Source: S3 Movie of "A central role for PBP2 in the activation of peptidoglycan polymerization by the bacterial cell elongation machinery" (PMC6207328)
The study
The authors use genetics, biochemistry and live imaging in the rod-shaped bacterium Escherichia coli to study how the Rod system, which builds cell wall during elongation, is controlled. Its parts include the glycan polymerase RodA, the crosslinking enzyme PBP2 and the actin-like protein MreB.

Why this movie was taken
It is the normal-PBP2 reference for a matching movie of a PBP2 variant, L61R. The cells make wild-type PBP2 fused at its N-terminus to msfGFP, from an IPTG-inducible promoter (15 µM IPTG, M9 minimal medium). The caption says WT cells; the text says the native PBP2 gene, pbpA, is deleted in these strains. Single grey panel: bright signal is msfGFP-PBP2. TIRF lights only about the 200 nm nearest the coverslip. Living cells on an agarose pad, about 30°C, continuous illumination, 1 s between frames for 1 min (60 frames). No scale bar or clock is printed, and cell outlines are not marked.

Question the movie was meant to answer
How is PBP2 distributed near the cell surface, and what, if anything, does its signal do over one minute?

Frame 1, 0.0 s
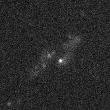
These E. coli cells elongate by inserting new peptidoglycan along their sidewalls, where RodA polymerizes glycan strands from lipid II and PBP2 crosslinks them into the existing wall. PBP2 crosses the inner membrane once, with its catalytic domain in the periplasm, so the msfGFP on its N-terminus sits in the cytoplasm and reports where the enzyme is, not whether it is crosslinking. In earlier work, active Rod complexes moved around the cell circumference with MreB filaments, driven by wall synthesis, while much of the PBP2 pool diffused in the membrane. This movie probes how normal PBP2 divides between those states, as the baseline for L61R.

At the start, PBP2 appears mostly as a faint, uneven haze in two roughly parallel elongated patches, probably the coverslip-facing membranes of neighbouring rods. That fits a dispersed, mobile population, which would blur during an exposure. One compact, bright focus stands out near the end of one patch, with dimmer concentrations in its neighbour. The focus could be PBP2 held in a Rod complex, several clustered molecules, or a fusion aggregate. A single frame cannot separate these; directed movement, immobility or disappearance over the coming seconds will help.

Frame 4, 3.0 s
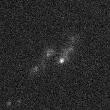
PBP2 seems to exist in both a held and a mobile state. The bright focus stays compact through these three seconds and shifts by less than its own width, so its molecules are probably confined. A freely diffusing membrane protein would be expected to wander or blur over this time. In other E. coli work, Rod complexes travel at only tens of nanometres per second, so a moving complex would barely have advanced yet. An active complex, a stalled one and an aggregate all remain possible.

Around it, the fainter PBP2 signal rearranges from second to second: in the same cell the haze is strongest at the far end at first, but later nearer the focus. This fits molecules diffusing in the inner membrane, although photon noise and bleaching also alter so dim a signal. In the neighbouring rod, one concentration persists near the end, a middle one fades, and another becomes clearer toward the opposite end, perhaps through brief binding or chance crowding.

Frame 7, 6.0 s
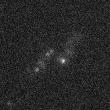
PBP2 in these cells still divides between held and mobile molecules, and more held sites now show in the neighbouring rod. There, the broad concentration near one end resolves by 4 s into two adjacent foci, which keep their places to within a fraction of their width through 6 s. A third focus, toward the opposite end, also persists from 4 to 6 s. PBP2 staying put for seconds suggests attachment to slow Rod complexes or to another confining structure. A spot beyond that third focus, close to the cell end, is clear only at 5 s, so it may be a brief visit or noise.

The bright focus persists and creeps sideways, oblique to the cell axis, by a fraction of its width. The paired foci do not shift with it, which argues against stage drift. A slow creep would suit a complex moving around the circumference, but it is close to the localization error, so directed motion is not established.

In the same cell, the haze keeps redistributing and ends fainter and more spread out, as expected for diffusing PBP2 with probable bleaching.

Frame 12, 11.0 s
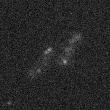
Some PBP2 now behaves like part of working Rod complexes: its foci travel slowly across the cell's width instead of only staying put. In the neighbouring rod, the paired foci creep together toward the cell's outer side, while the focus near the opposite end shifts the other way, most clearly after 8 s. Opposite directions in one cell rule out stage drift or a rolling cell. The bright focus in the other cell continues its sideways creep, so directed motion, doubtful at 6 s, is now better supported. If these rods touch and are about 1 µm wide, all four foci move at roughly 25-30 nm/s, as reported for MreB-linked, synthesis-driven motion.

The opposite-end focus and the bright focus end dimmer, through bleaching, molecules leaving, or movement up the curved wall beyond the TIRF zone. The haze still reshuffles each second, so a diffusing pool probably remains.

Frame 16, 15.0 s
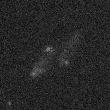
PBP2 foci lose signal as they approach the edges of their cells, while slow movement continues in both rods. The bright focus creeps steadily on, away from the neighbour. It has dimmed by about half since 5 s, holds level from 11 to 13 s, then drops again at 14 s, when it lies roughly 0.3 µm from its cell's midline if the rods are about 1 µm wide. There the curved membrane lifts off the coverslip, so climbing out of the TIRF zone may explain much of the loss. The abrupt last step also fits a few msfGFP molecules bleaching or PBP2 leaving the complex.

In the neighbouring rod, one of the paired foci weakens by 14 s and cannot be resolved at 15 s. The other keeps creeping toward the cell's outer side, along its earlier course. The opposite-end focus advances little and blends into haze by 15 s, so its run can hardly be followed further.

Meanwhile, a patch of PBP2 appears beside the bright focus only at 12 s, and the neighbour's haze gathers toward its far end. These second-scale changes suit mobile PBP2 diffusing past slower complexes; whether it exchanges with them is not shown.

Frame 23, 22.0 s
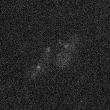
A complex carrying PBP2 appears to turn back in the neighbouring rod. Its remaining paired focus creeps outward until about 17 s, then moves back along nearly the same line, toward the bright-focus cell, at roughly 20 nm/s if the rods are 1 µm wide. It dims meanwhile but stays traceable. In Bacillus subtilis, MreB filaments often reverse, attributed to synthases pulling in opposite directions (PMC11208587). Here, a second complex taking over near the cell's edge would look alike.

Toward that rod's opposite end, a broad patch of PBP2 gives way to a compact focus, clear at 20 s, which starts to cross the rod by 22 s as the surrounding haze thins. Mobile PBP2 may have been captured by a Rod complex there, although an existing complex could have emerged from the haze.

In the bright-focus cell, the original focus fades out near the side away from the neighbour by about 17 s. A broad patch at that end peaks at 18 s and then disperses, as diffusing PBP2 would, and a faint focus appears nearer mid-cell from 20 s. The isolated spot away from these rods keeps its place, dims at 21 s and is undetectable at 22 s, as bleaching or blinking of a few molecules predicts.

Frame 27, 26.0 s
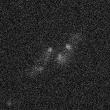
Slow, directed PBP2 movement is now clearest at the newly held site. The focus toward the neighbour's opposite end sharpens at 23-24 s and steps across the cell's width through 26 s, when it fades and spreads. Assuming touching rods about 1 µm wide, it moves at about 40 nm/s, which suits a Rod complex carried around the circumference by wall synthesis.

The neighbour's returning focus and the bright-focus cell's mid-cell focus creep the same way, at roughly 20-30 nm/s. The isolated spot reappears at 23 s in its old place and at its former brightness, so its absence at 22 s was probably blinking. It stays fixed, arguing against stage drift, though a slight roll of both cells could contribute to the shared direction.

The returning focus brightens by 25 s as it leaves the cell's edge, so bleaching alone cannot explain its changing signal; PBP2 molecules may have joined, or the complex moved closer to the coverslip. The bright-focus cell's mid-cell focus also strengthens at 26 s, while the haze over the end that held the original focus gathers into a denser patch, perhaps mobile PBP2 crowding or being briefly captured.

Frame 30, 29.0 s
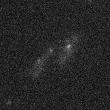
The two PBP2 populations separate more clearly here: the diffuse pool reshapes within a second, while molecules at two confined sites stay put or barely creep. In the bright-focus cell, the dense patch spreads by 27 s and is largely gone by 28 s, too fast for transport at Rod-complex speeds. It was probably mobile PBP2 that crowded there briefly, though bleaching may add to the loss.

That cell's mid-cell focus dims at 27-28 s and then brightens in nearly the same place. That argues against permanent bleaching alone; fluorophore blinking, a small change in depth, or PBP2 joining a persistent site could explain it. The neighbour's returning focus edges slightly further across its cell and is dimmer by 29 s, a continuation of its course but a small one.

In the neighbour, the focus toward the opposite end lingers faintly at 27 s without clear further movement, then is lost in haze that extends along the rod. Whether it bleached, climbed out of the TIRF zone or released its PBP2 cannot be told.

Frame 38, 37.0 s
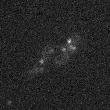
PBP2 is now confined at more sites, most of them moving as Rod complexes would. In the neighbour, a spot halfway along emerges from the haze near the outer side, brightens by 34 s and creeps steadily across the cell's width through 37 s. The bright-focus cell's mid-cell focus moves the same way, then broadens and appears as two spots at 37 s. On the earlier assumption of rods about 1 µm wide, these speeds are about 20-40 nm/s.

The neighbour's returning focus barely moves, at under 5 nm/s, before blurring at 37 s. Its fixed position beside a moving one weakens the cell-roll explanation I raised at 26 s and suggests a paused or stalled complex.

Two further foci appear in the bright-focus cell by 32-34 s, on the side facing the neighbour, and both creep inward in the same direction. The one nearer the far end becomes the brightest by 37 s. Complexes circling up from the side wall into the TIRF zone would appear dim at the edge and brighten inward like this, though recruitment of PBP2 could add. Toward the end that held the original focus, a dense patch forms at 30-32 s and disperses by 33 s, as mobile PBP2 would.

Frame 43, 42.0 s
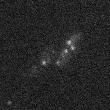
PBP2 now shows its clearest sign of sustained travel with Rod complexes, while other sites stop. The focus halfway along the neighbour continues across the rod, and the bright-focus cell's focus on the side facing the neighbour advances in the same direction. With rods taken as about 1 µm wide, both move at roughly 30 nm/s, which suits MreB-linked motion powered by wall synthesis. A cell roll is unlikely, because the bright-focus cell's two spots seen at 37 s resolve into one focus that stays put from 39 s, near the side away from the neighbour. The isolated spot is also nearly fixed, so stage drift is far too slow to explain the runs.

The brightest focus in that cell spreads into haze at 40-41 s and re-forms nearby at 42 s, perhaps through PBP2 exchange, depth change or blinking. The neighbour's paused focus sharpens at 39-40 s and creeps on again, then nearly vanishes by 42 s near the side facing the bright-focus cell, by bleaching, release or climbing out of the TIRF zone. Toward the end that held the original focus, faint PBP2 condenses into a focus by 42 s, possibly a new capture. A spot at that cell's far end lasts only at 39 s, as expected of mobile PBP2.

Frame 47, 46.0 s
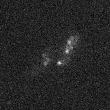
Complexes carrying PBP2 keep circling the cells, and one now heads the opposite way. In the bright-focus cell, the mid-cell focus that had stopped near the side away from the neighbour begins to drift back toward the neighbour, at roughly 30 nm/s if the rods are 1 µm wide. Its complex may have reversed, or another may have taken its place. The focus facing the neighbour creeps more slowly in the usual direction, and the one nearest the far end stays within its jitter. Opposed and static foci in one membrane argue strongly against roll.

The focus halfway along the neighbour loses much of its brightness between 42 and 43 s, yet a dimmer spot continues along the same course to 46 s. Some msfGFP probably bleached or some PBP2 left, without stopping the complex.

The recently condensed focus, at the end that held the original focus, moves inward from the cell's edge as it brightens. PBP2 may be joining it, but a complex carried around the curved wall into the TIRF zone would look the same, so my suggestion of a new capture at 42 s is less secure. The isolated spot drops abruptly in place at 46 s, as bleaching or another blink predicts.

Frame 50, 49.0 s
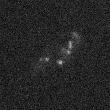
Complexes carrying PBP2 move in opposite directions side by side in the bright-focus cell. The focus nearest its far end advances away from the neighbour, while the mid-cell focus keeps moving back toward it, on lines only about 0.2 µm apart along the rod if the rods are 1 µm wide. As they draw level they blur into a short streak by 49 s. The streak is thus best read as two complexes passing, and a filament cannot be inferred.

In the same cell, the focus on the neighbour-facing side moves steadily inward across the rod, dimming as it goes. The one at the end that held the original focus advances more slowly, partly along the rod, staying bright through 48 s and then broadening and dimming. Both remain in the tens of nm/s. Dimming during travel again suggests bleaching or PBP2 loss without stalling of the complex.

In the neighbour, dim scattered PBP2 resolves into a compact focus near the side facing the bright-focus cell, almost fixed from 47 s. It lies about a quarter of a micrometre along the rod from the earlier traveller, so it is probably another site. A spot across the width from it at 49 s is too brief to call held.

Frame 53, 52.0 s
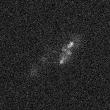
The two counter-moving complexes in the bright-focus cell draw level and begin to pass. Their PBP2 streak condenses into one bright focus at 51 s, then elongates again at 52 s with the order across the rod exchanged. Two complexes continuing on adjacent lines explain this most simply; both turning back would also require them to swap lines. Crossing MreB patches made up about 7% of traces in a B. subtilis study (PMC5467245). Opposite motions at one level of the rod cannot come from roll.

Mobile PBP2 meanwhile spreads through the same membrane. By 52 s, a band of haze joins the focus at the original-focus end to mid-cell, far faster than Rod-complex transport. That focus remains compact and creeps on, more along the rod than across it. The neighbour-facing traveller still advances slowly, now well past the midline, then dims and broadens by 52 s, perhaps by climbing the far wall or losing PBP2.

In the neighbour, the compact focus holds still to 50 s and is gone at 51 s. Bleaching of a few msfGFPs, or PBP2 release, fits this better than gradual movement out of the TIRF zone. Haze appears along that rod at 51 s and gathers toward its far end by 52 s, but whether it includes released PBP2 cannot be told.

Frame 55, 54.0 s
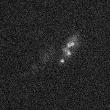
PBP2's mobile pool clears from part of the bright-focus cell, leaving confined molecules behind. The band of haze that reached from the focus at the original-focus end to mid-cell thins at 53 s and is gone by 54 s, while that focus stands out compact and bright. Loss this fast fits diffusion away, perhaps with bleaching; capture of a few molecules by the focus is possible but not shown. The focus shifts slightly, more toward mid-cell than across the rod, so these seconds do not strengthen the case for circumferential travel.

The former neighbour-facing traveller, now near the opposite side, sharpens and brightens in nearly the same place. Renewed PBP2 occupancy, blinking or a depth change could do this; permanent bleaching could not. Beside it, a spot nearer the neighbour brightens at 53 s and fades again. Farther along, the two passing foci stay on their separate lines and draw apart, one away from the neighbour and one toward it, which supports two complexes crossing.

In the neighbour, haze spreads along the rod at 53 s and then dims without forming a focus, as diffusing, bleaching PBP2 would.

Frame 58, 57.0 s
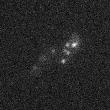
The two complexes that passed each other in the bright-focus cell now separate clearly. The one heading away from the neighbour moves on across the width and is brightest at 57 s, while its partner moves the other way, at roughly 30 nm/s if the rods are 1 µm wide. Their straight, opposed courses make two independently moving complexes the likely reading. The brightening could be recruitment of mobile PBP2 or a depth change.

The focus at the original-focus end again advances across the rod in small, same-direction steps, so its circumferential travel looks better supported than at 54 s. The former neighbour-facing traveller, between them, has stopped near the far side; it edges back toward the neighbour and dims by 57 s, as a second spot shows beside it. That could be another reversal or PBP2 shifting between adjoining sites.

Near that cell's far end, PBP2 gathers at 55 s and disperses, as mobile molecules would. In the neighbour, a faint spot holds its place at 56-57 s, too briefly to call captured.

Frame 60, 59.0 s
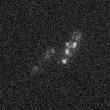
Normal PBP2 ends the minute still split between sites that travel, sites that pause and a mobile pool. In the bright-focus cell, the focus at the original-focus end takes further small steps across the rod in its earlier direction, as a working Rod complex would. The outer of the two foci that crossed no longer advances: it is bright at 58 s, then dims in place, so its complex may have paused. Its partner blurs at 58 s and sharpens again at nearly the same site. The mid-cell focus brightens and lies further back toward the neighbour, which extends its apparent reversal, although changing occupancy of two adjoining spots could still mimic this.

In the neighbour, the faint spot persists through 59 s, so brief holding now looks more likely than at 57 s, while haze spreads beside it, probably as PBP2 diffuses.

Over the minute, slow sideways runs in both directions suggest that some PBP2 moves with Rod complexes. How large that fraction is, and whether moving PBP2 is crosslinking wall, this movie cannot show.

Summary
The Rod system inserts peptidoglycan along the sidewall, with RodA making glycan strands and PBP2 crosslinking them. Over the minute, PBP2 showed a haze that reshaped within a second, and about a dozen foci, most of which crept across the rod's width in nearly straight runs. The bright focus travelled from 0 s to about 17 s, fading as it neared its cell's edge. The neighbour's paired foci moved the opposite way to its third focus (0-13 s), and another focus crossed that rod from 29 to 46 s. In the bright-focus cell one ran from 34 to 53 s, and another travelled obliquely from 42 to 59 s near the first focus's site. Most runs were about 20-40 nm/s, assuming touching rods about 1 µm wide. Some foci paused for several seconds, and three seemed to turn back, at about 17, 42 and 54 s.

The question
Largely answered for these two rods. Near the surface, normal PBP2 is spread unevenly as haze plus a few compact foci per rod (0, 37 and 59 s). The haze gathers and disperses within one or two seconds (26-28 and 52-54 s), as diffusing molecules would. Most lasting foci move slowly across the rod, as expected for PBP2 in Rod complexes, with pauses (the neighbour's focus at 29-37 s). Opposed motion in one rod (0-11 and 47-57 s) excludes drift or roll. Earlier single-molecule work found about 22% of PBP2 bound, with 42% of bound molecules moving (PMC7089770). This movie cannot give the bound fraction, show crosslinking or prove MreB association. Two rods without outlines are a thin baseline for L61R; the matching L61R movie also shows foci crossing its rods in both directions, so any difference needs counts over many cells.

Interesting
1. Two PBP2 foci in the bright-focus cell passed each other in opposite directions on lines about 0.2 µm apart (47-57 s), and three foci seemed to reverse. In B. subtilis, frequent reversals are attributed to synthases pulling opposite ways (PMC11208587). The opposed motion is well supported; reversal rather than replacement by a second complex is less certain. Test with sparse HaloTag-PBP2 and MreB imaged together around the whole circumference.

2. The bright-focus rod gained foci, from one obvious at 0 s to about four at 59 s. Its total signal roughly halved by 15 s and then about tripled, while the neighbour's fell by about a quarter. Bleaching of the haze cannot explain a rise; unbleached PBP2 probably arrived from outside the TIRF zone, and several foci did appear at one edge and brighten inward. I am fairly sure of the change, less of its cause; compare intermittent illumination and FRAP.

3. Foci dimmed and rebrightened while staying on course. The isolated spot vanished only at 22 s, returned unchanged at 23 s, and was lost in one abrupt step at about 46 s, so blinking may mimic PBP2 exchange. Moderate confidence; test with fixed-cell blinking controls and mecillinam, which blocks PBP2.

